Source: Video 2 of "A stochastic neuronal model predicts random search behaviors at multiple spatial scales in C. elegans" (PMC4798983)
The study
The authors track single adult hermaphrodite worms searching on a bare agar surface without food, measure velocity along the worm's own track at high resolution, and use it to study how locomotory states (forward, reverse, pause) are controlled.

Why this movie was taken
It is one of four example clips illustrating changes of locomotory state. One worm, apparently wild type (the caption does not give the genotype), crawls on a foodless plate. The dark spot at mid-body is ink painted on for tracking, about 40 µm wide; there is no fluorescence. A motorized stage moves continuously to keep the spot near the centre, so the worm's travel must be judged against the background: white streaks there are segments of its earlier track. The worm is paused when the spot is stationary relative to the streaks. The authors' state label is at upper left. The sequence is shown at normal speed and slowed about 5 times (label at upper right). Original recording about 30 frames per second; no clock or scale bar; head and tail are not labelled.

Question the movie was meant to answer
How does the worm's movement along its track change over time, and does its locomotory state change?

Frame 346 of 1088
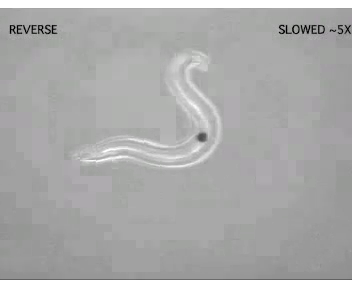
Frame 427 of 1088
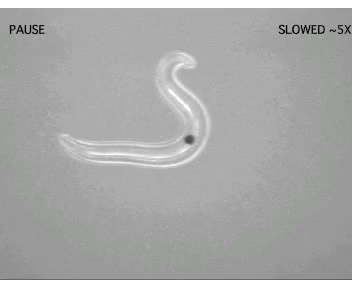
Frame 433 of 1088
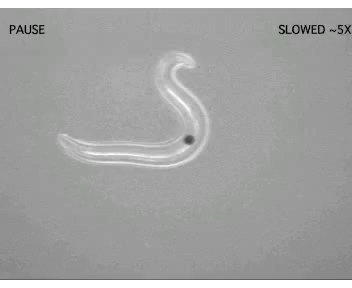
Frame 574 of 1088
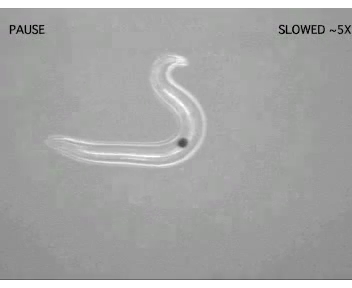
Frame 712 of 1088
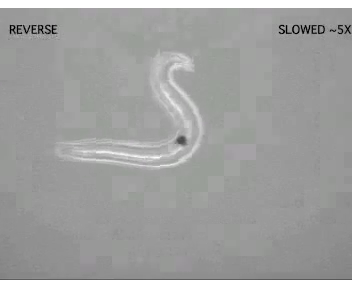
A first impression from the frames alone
The head half loses its curvature while the rear bends persist on the same agar. In the frames, the gentle arch in the head half flattens early in the pause and this half ends almost straight. The midbody bend and tail hook largely remain for about 2.5 s of real time. If agar grip and surface tension simply froze posture, both halves should have been held. I infer that the rear may keep motor tone while the head half relaxes or is driven separately. This weakens a purely passive account of the stored wave shape. The front bend was shallower and the head was actively swinging, so the comparison is not clean.

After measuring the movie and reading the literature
Worm's front straightens mostly before it pauses
In one pause of about 2.5 seconds by one reversing worm, the deep middle and tail bends kept their size while the neck and head kept changing shape, but most of the neck's straightening had already happened while the worm was still moving, and independent head movement is already known.

A worm crawling backward stops for about 2.5 s and then resumes backward crawling. The first reader saw the front half lose its arch early in the stop while the midbody bend and tail hook stayed, and suggested that the rear keeps muscle tone. What follows concerns one pause in one worm. No muscle activity was imaged and nothing was silenced, so cause is untested.

The contrast is real but mistimed. The front arch measures 93 degrees well before the stop, 36 at frame 311 and 13 when the PAUSE label begins at frame 359. About 86% of the flattening therefore belongs to the reversal. The rest vanishes over about 0.3 s; the front then bends slightly the other way and regains about 14 degrees before the pause ends. The head tip swings both ways. The fast copy of the same event agrees.

The rear keeps its peak curvature. Its pattern slides slightly; once that shift is removed, rear angles vary by 1.7-1.9 degrees, the head half by 7.1 and the head tip by 17.5. The shift was fitted on the rear, which flatters it, and before removal one rear stretch varied more than the head half did.

I first thought the wave had simply stopped with the neck between two bends. Five half-cycles of reversal in three movies do not support this: at the same midbody bend position, median front angles ranged from 65 degrees opposite to 17 degrees the same way. Wave position does not fix the front's shape.

"Driven separately" fits the front better than "relaxes", because the bend changes sign and returns, and because both body halves lengthen about equally, roughly 4-5%, though tips are hard to find. The rear could be held by tone or passively by agar grip; a moving front beside a still rear does not decide this.

Other clips: one of three shows a weak version (Video 1). Video 3 keeps about 80% of its front bend and Video 4 deepens it, though both pauses last under half a second.

The source paper plots velocity and posture at entry to pauses. In the passages and six figures I opened, it does not compare front and rear through a pause. The nearest known result is that stimulating the stop neuron RIS freezes bends with tone kept and some anterior relaxation (PMC6736843). Head bending apart from body bends is also known. What is left as new is one natural example, of low interest unless it is repeated across many pauses with muscle imaging.

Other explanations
(1) Rear keeps tone while the front relaxes, as with RIS stimulation: about 0.2. For: rear shape is held to 1.7-1.9 deg after shift removal; PMC6736843 reports frozen posture, sustained muscle tone and anterior lengthening. Against: both halves lengthen about equally here, and the front re-bends instead of staying slack. Untestable without activity imaging.
(2) Rear held only by agar grip and stiffness while an active head bends the front: not separable from the best explanation; it is a reading of the rear that nothing here excludes. A moving front beside a still rear does not by itself weaken a passive account of the rear.
(3) Front loss is only the travelling wave or residual creep: about 0.15. For: 80-86% of the loss is before the stop. Against: the last 19 deg vanish at frames 349-409 with about 0.01 body length of rear shift, and the front residual is unchanged by shift removal (7.2 to 7.1 deg).
(4) Artefact of segmentation, compression or repeated frames: about 0.05. Against: overlays fit, visible by eye, both copies agree.

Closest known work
Nearest: PMC6736843 (opened). Stimulating the stop neuron RIS freezes bending angles along the body, muscle tone and calcium are sustained, the body lengthens about 2.5% and the anterior third about 10%, with "some anterior muscle relaxation". Same: stopped wave, stored bends, front treated differently. Differs: optogenetic stop; here a spontaneous pause in a reversal, and lengthening not front-specific. What is left as new: one natural instance with curvature measured through the pause.
PMC5780044 (opened): without premotor interneurons the head oscillates and body bends stall, with robust muscle activity; removing A, B and D motor neurons attenuates body bends while head bending persists. Differs: ablation.
PMC7014571 (opened): SMD-driven head-casts ending anterior to midbody, commoner when the crawl cycle is slow. Differs: forward crawling.
PMC4798983 (source, opened): posture at entry to pauses only.
PMC2276863, PMC3391229: abstracts in the search only, not opened.

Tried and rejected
Loss as a pause event: rejected, about 86% precedes the label. Wave stopped at a low-curvature phase as a rule: not supported over 5 half-cycles. My first reading that the rear changes as much as the front: corrected, it is mostly a shift of the rear pattern. Residual creep as sole cause: rejected. Front-specific lengthening: not found. Equal relaxation of both halves: rejected, rear peak curvature unchanged. Front shortening near frame 691 (143 to 127 px) noticed, not pursued, because it depends on a faint head tip. Frames about 730-755 excluded, where the centreline fails at the folded tail hook.

